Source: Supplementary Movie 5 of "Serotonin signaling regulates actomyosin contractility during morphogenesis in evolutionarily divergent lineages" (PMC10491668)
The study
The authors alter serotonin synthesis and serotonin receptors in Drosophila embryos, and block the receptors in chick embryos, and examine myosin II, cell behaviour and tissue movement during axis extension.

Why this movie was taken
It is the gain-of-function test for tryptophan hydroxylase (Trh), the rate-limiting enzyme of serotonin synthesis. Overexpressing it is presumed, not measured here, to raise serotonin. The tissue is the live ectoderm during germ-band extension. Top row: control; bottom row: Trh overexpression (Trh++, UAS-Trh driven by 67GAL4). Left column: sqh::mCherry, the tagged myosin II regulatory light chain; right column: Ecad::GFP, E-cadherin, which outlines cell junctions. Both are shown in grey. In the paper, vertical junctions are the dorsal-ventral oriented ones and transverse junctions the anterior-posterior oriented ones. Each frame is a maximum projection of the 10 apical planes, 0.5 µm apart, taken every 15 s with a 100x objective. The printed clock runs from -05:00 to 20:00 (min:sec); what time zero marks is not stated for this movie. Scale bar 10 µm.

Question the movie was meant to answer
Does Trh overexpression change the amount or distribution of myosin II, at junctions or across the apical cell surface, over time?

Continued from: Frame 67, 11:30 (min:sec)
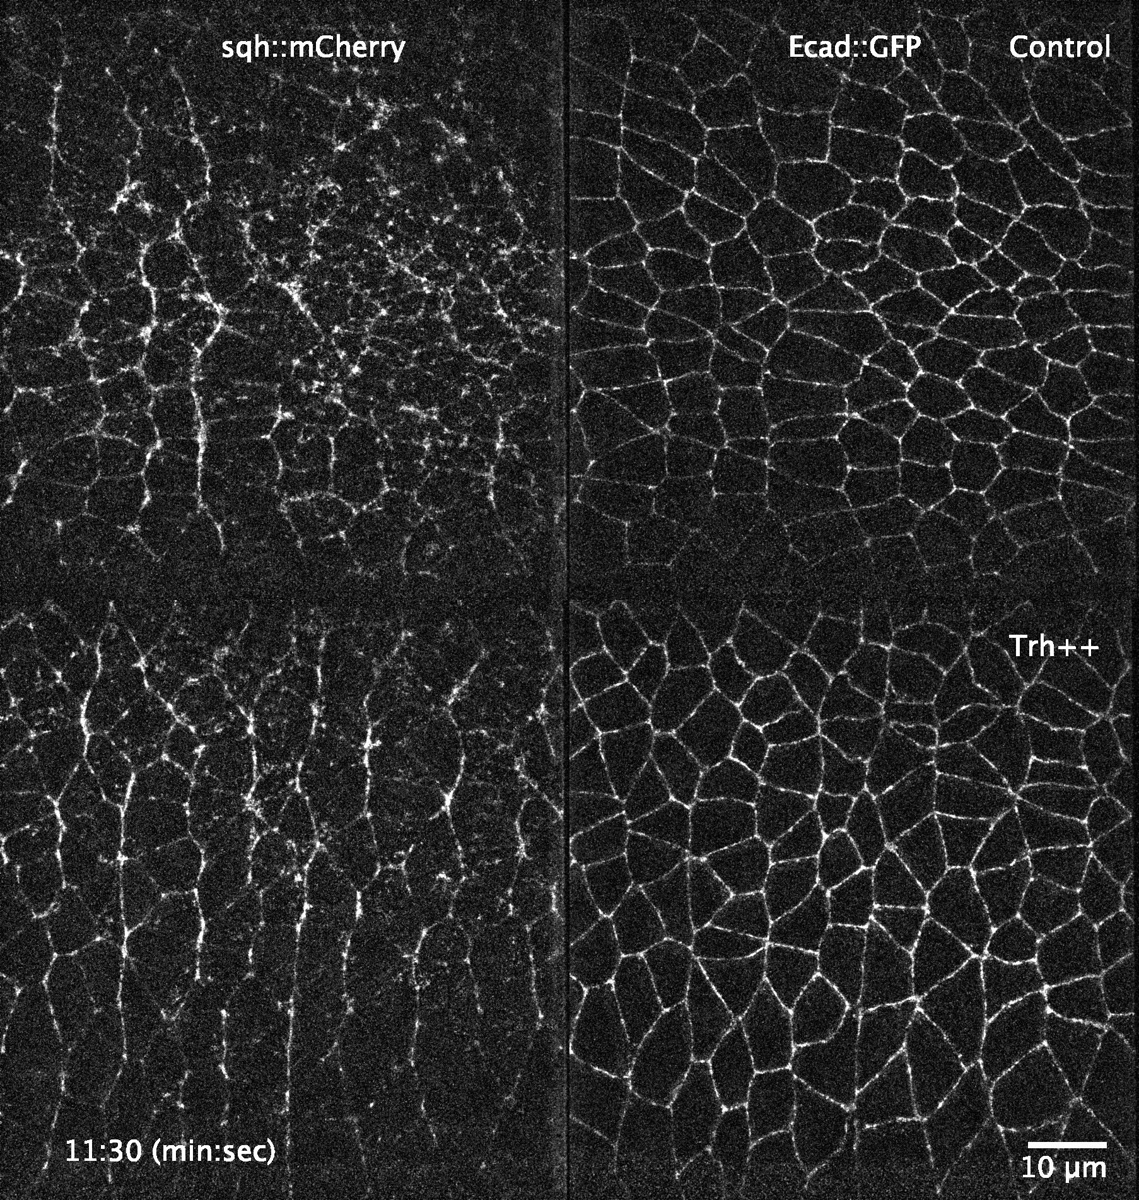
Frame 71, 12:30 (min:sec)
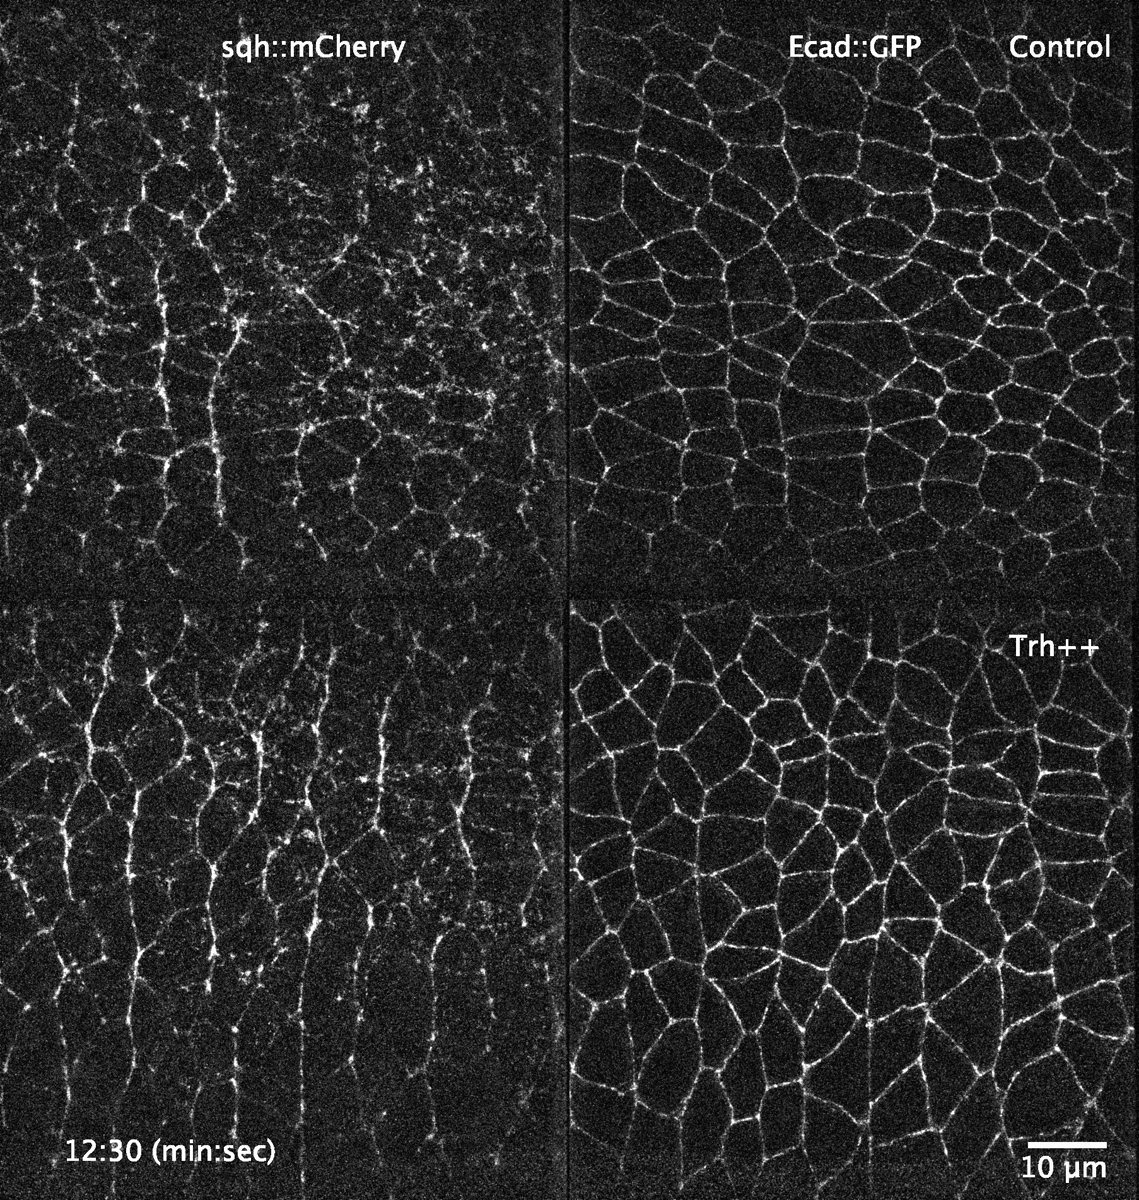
Control cells keep their junctional cables while the medial network over them loosens, again showing that the two pools are regulated separately. The coarse sqh::mCherry clusters of 11:30 give way to finer specks, and the clump at the head of the oblique run is gone by 12:00, leaving a thin, straighter line. The two vertical cables persist, and from 12:15 a bright rung links them lower down, while myosin outlines the cell between their upper ends more completely. Such cross-links show that control polarity is still partial. A vertical contact that closed near 10:15 opens into a transverse junction, and the sheet lengthens at about 5% per minute, its fastest.

In Trh++, medial specks return around the central cables at 11:45 and spread by 12:00, so pulses recur within about a minute, yet the stretched half stays sparse. The cables outlast this pulse. On one, several E-cadherin junctions converge on a rosette that stays closed. Elsewhere two cells newly meet across a former vertical contact, so some rearrangements complete while others stall. Trh++ still differs in cable order and sparser medial myosin, and it extends more slowly here.

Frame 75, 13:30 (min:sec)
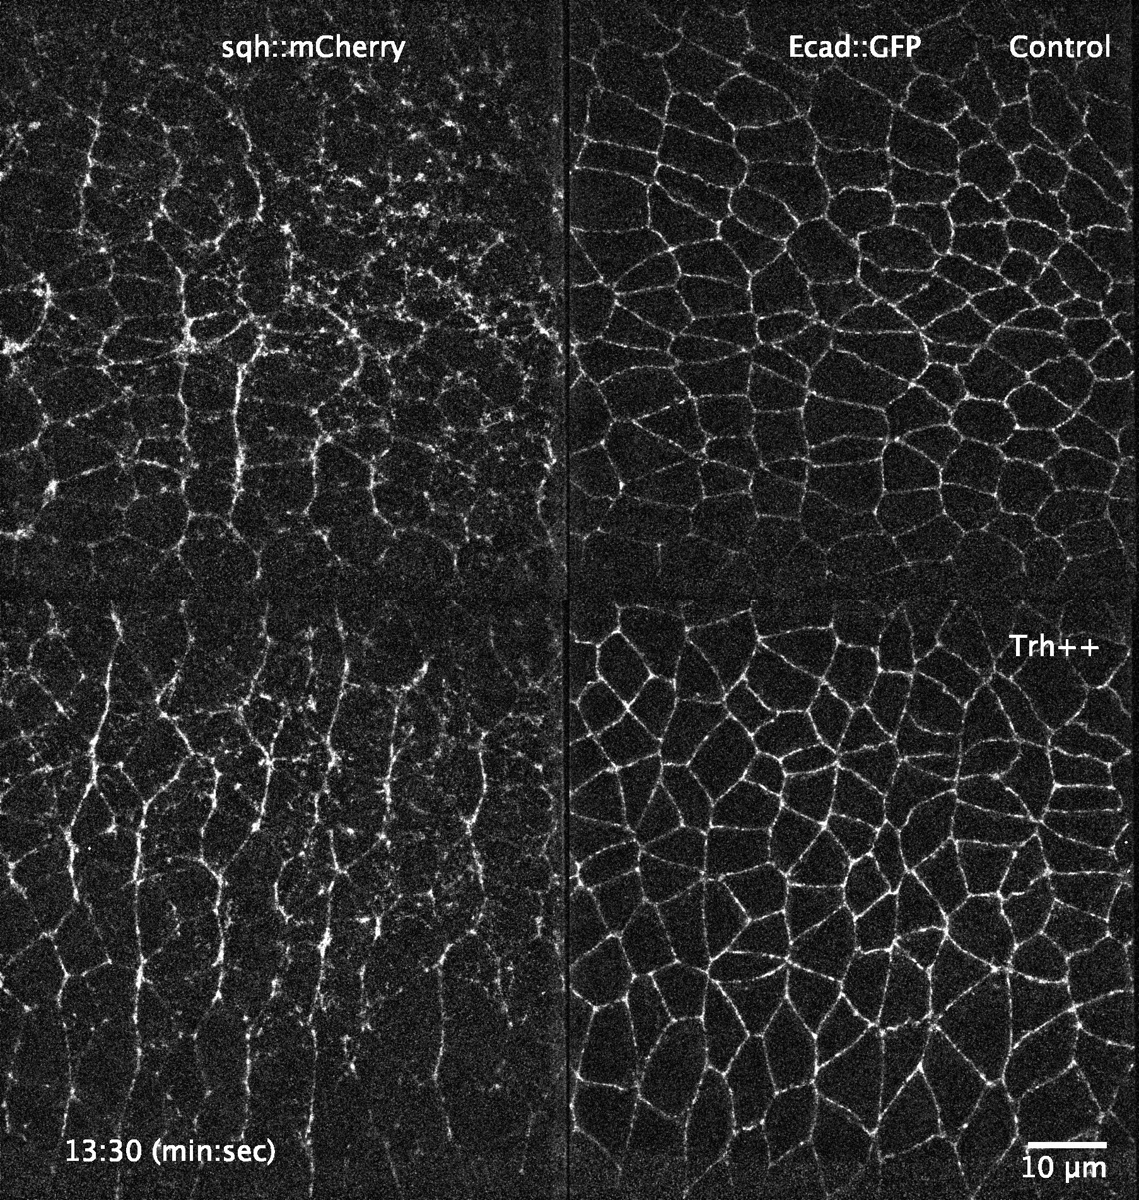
Control cells are putting myosin II onto junctions of every orientation around a small cell between the two cables, and that cell is losing apical area. Transverse and oblique junctions linking the cables strengthen from 12:45, leaving a bright sqh::mCherry focus where they meet the inner cable. As this ring forms, the cell's E-cadherin outline shrinks by roughly a fifth, as expected if the ring contracts it. The lower rung seen at 12:30 fades, so these cross-links are temporary. The inner cable also thins below the focus while the other stays strong, as expected if each junction regulates its own myosin.

Beside them, medial specks thicken over several cells by 13:00. At 13:15 a nearby curved junction brightens, then partly dims; medial myosin may flow into it, but separate recruitment would look similar. Control lengthening stalls for this minute, while several earlier four-cell meetings open into transverse junctions.

In Trh++, medial specks spread through much of the rounder half by 13:00, then thin but do not vanish. Most cables persist, though some become weaker and more beaded, so their continuity also fluctuates. The rosette there stays closed, and Trh++ still shows the more regular cable array.

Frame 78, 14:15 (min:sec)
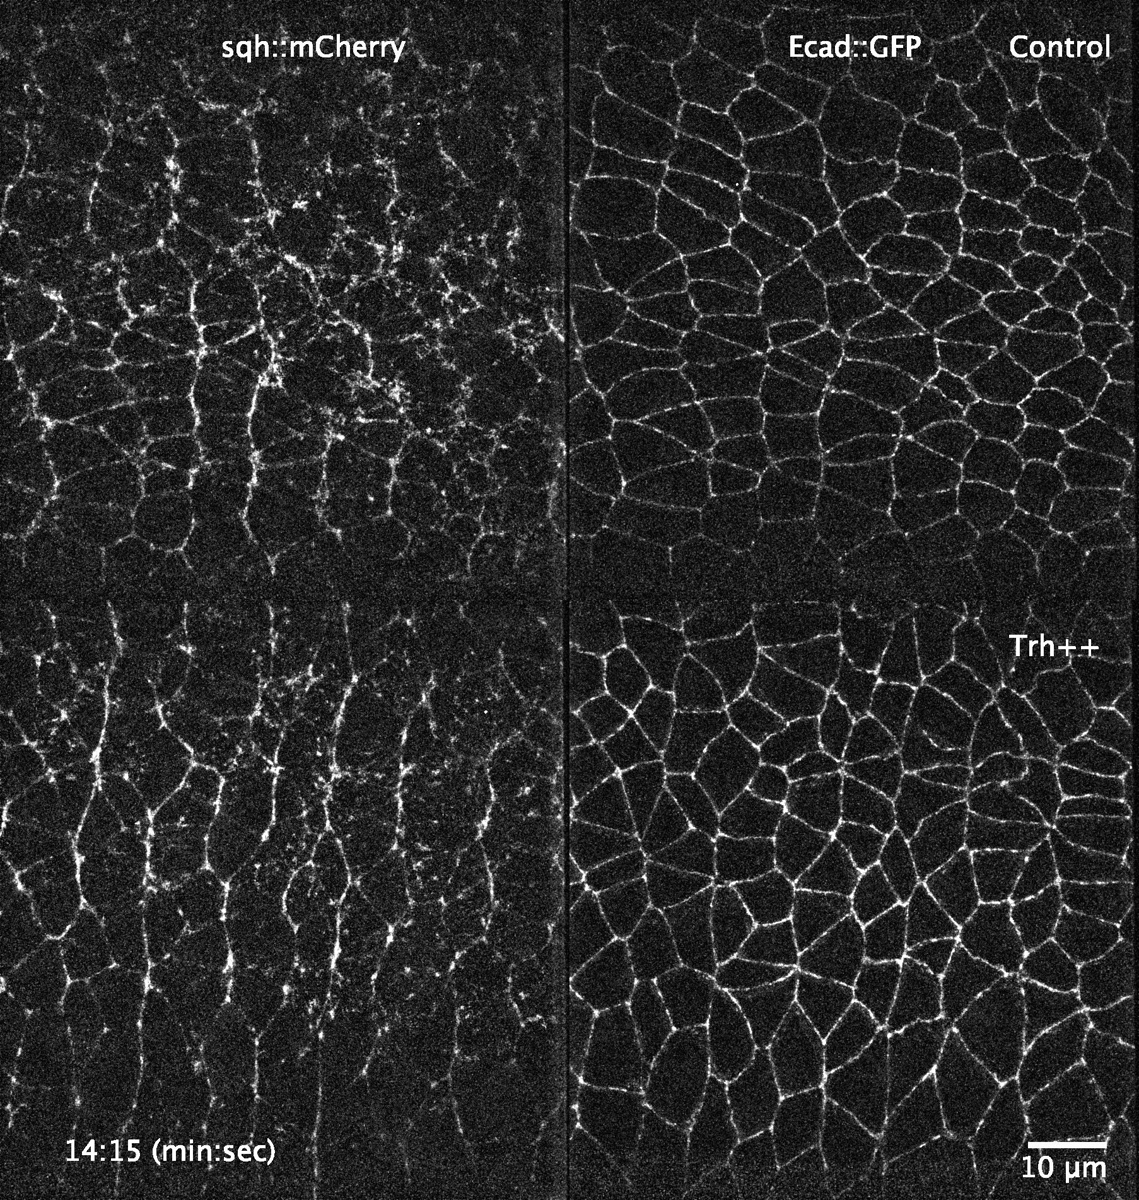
Control cells are returning junctional myosin II to vertical alignment around the small cell between the cables, which keeps contracting, while medial pulses continue. The sqh::mCherry focus on the inner cable stays bright through 14:00, then largely dissipates by 14:15. By then the small cell has lost about a third of its 12:30 apical area and has withdrawn from one neighbour, letting the cells around it come together. The thinned cable below regains myosin, making the line more even. The linking junctions also dim, although other transverse junctions remain labelled. The junctions may be reloading locally or drawing myosin from the focus; these frames cannot distinguish the two.

Beside the other control cable, medial specks condense near its upper bend by 14:15, at a place where a vertical contact has recently closed and cells are changing partners. A second cluster forms over neighbouring cells.

In Trh++, medial specks gather again around the central cables by 14:00, with patches remaining at 14:15. Most cables endure, but one becomes thinner and more beaded as specks appear beside it. Medial activity is therefore recurrent, though still patchier than in the control. One Trh++ rosette stays closed while single-contact exchanges go on around it.

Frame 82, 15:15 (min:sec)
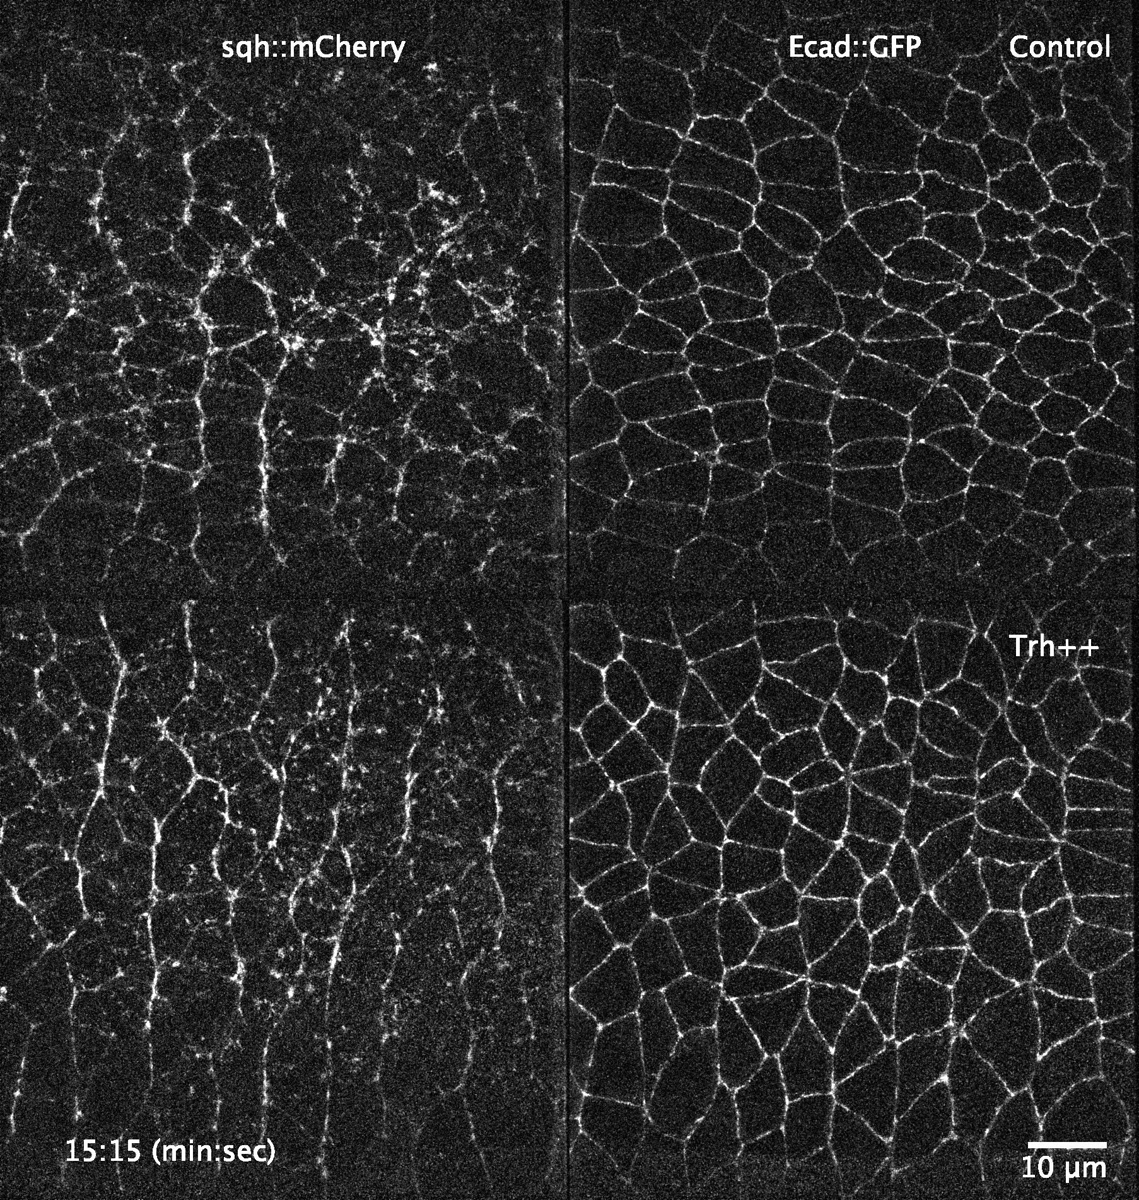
Control cells are concentrating medial myosin II at discrete sites while their cables reload junction by junction. The sqh::mCherry cluster beside the upper bend of one cable spreads along it by 14:45, then tightens into a bright focus by 15:15. This focus sits at the meeting of four cells whose vertical contact has just closed, as expected if myosin gathers where a junction collapses. A looser neighbouring cluster breaks up, and a second compact focus forms close by. Below its bend, the cable becomes stronger and straighter, while the oblique run beside it thins. The large cell between the cables' upper ends is now more fully ringed by myosin but keeps its apical area, unlike the small cell beneath it, which stays contracted.

In Trh++, medial myosin rises rather than falls: fine specks in the rounder half cover half as much area again by 15:15, for the first time as much as in the control. A bright transverse run between cables at 14:45 is largely gone by 15:15, whereas most vertical cables outlast it. Transverse junctions can therefore recruit myosin but hold it only briefly, which suggests that persistence contributes to the polarity.

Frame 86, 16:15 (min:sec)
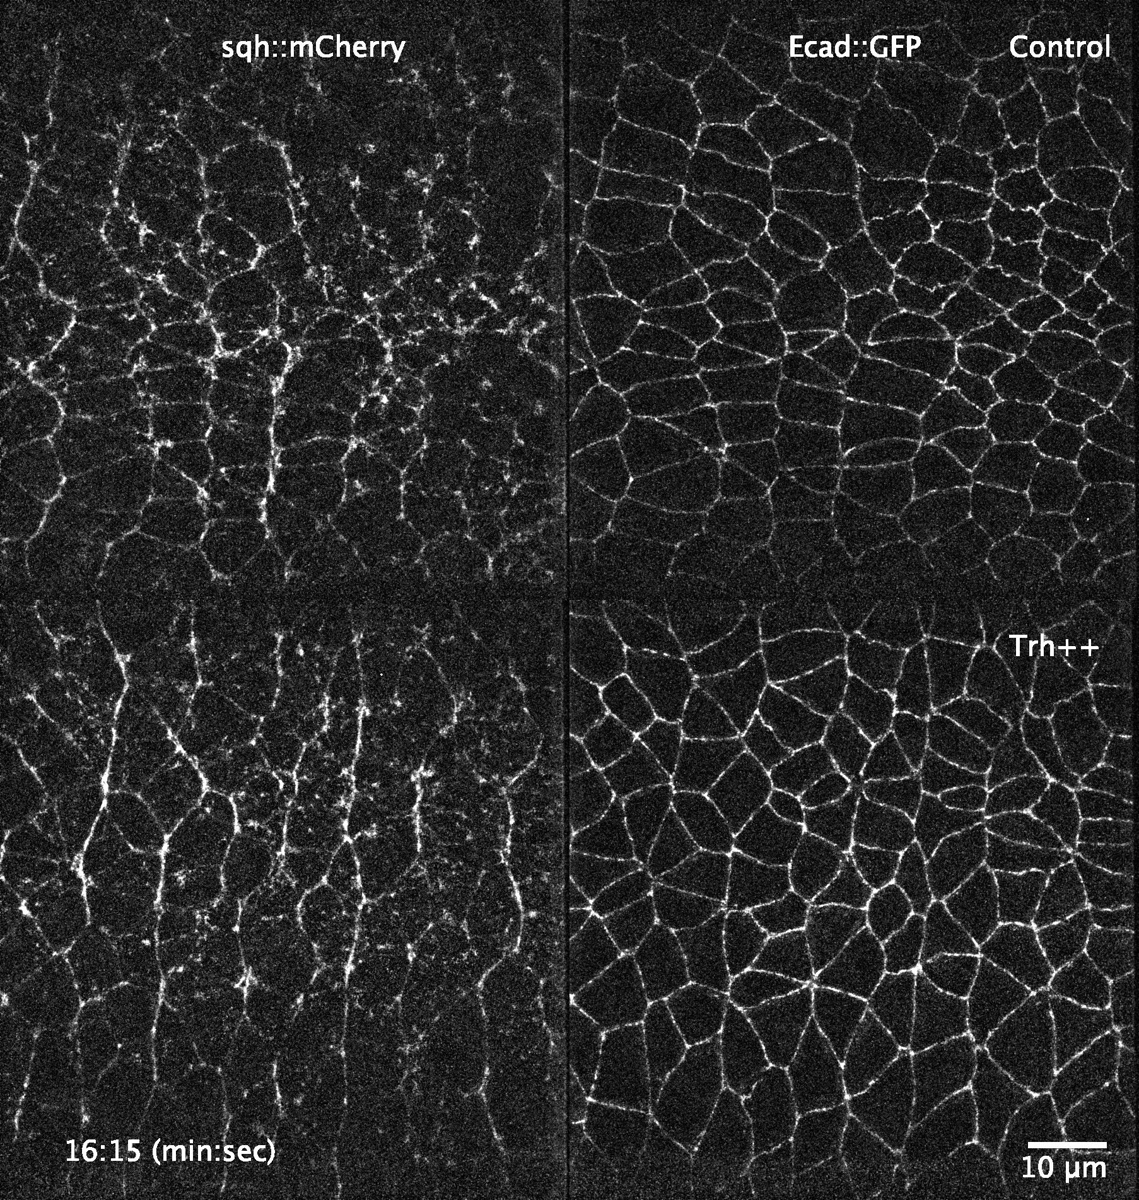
Control cells are releasing the myosin II they had gathered at foci, and their medial pool passes through a lull. The sqh::mCherry focus beside the long cable's bend shrinks to a small spur by 15:45 and then dissipates. The neighbouring focus first stretches along a junction, then breaks up, while another peaks at a vertex farther down around 15:45 and loosens. Bright medial myosin falls by about a third at 15:30–15:45 and recovers as dispersed specks by 16:15, while vertical junctions keep their load, so the pools again vary independently. The first two foci fit medial myosin joining junctions, or simple disassembly.

Around the small cell between the cables, myosin concentrates at a lower corner and on a short junction above it by 15:45–16:00, then weakens. The large cell above stays round, but the small cell narrows further, to about half its 12:30 area. The inner cable fades below that corner, whereas the long cable stays strong.

In Trh++, a central cable becomes brighter and more continuous by 16:15 while medial specks persist beside it, so the two pools need not trade off. Medial coverage there now equals or exceeds the control's. The rosette there stays closed.

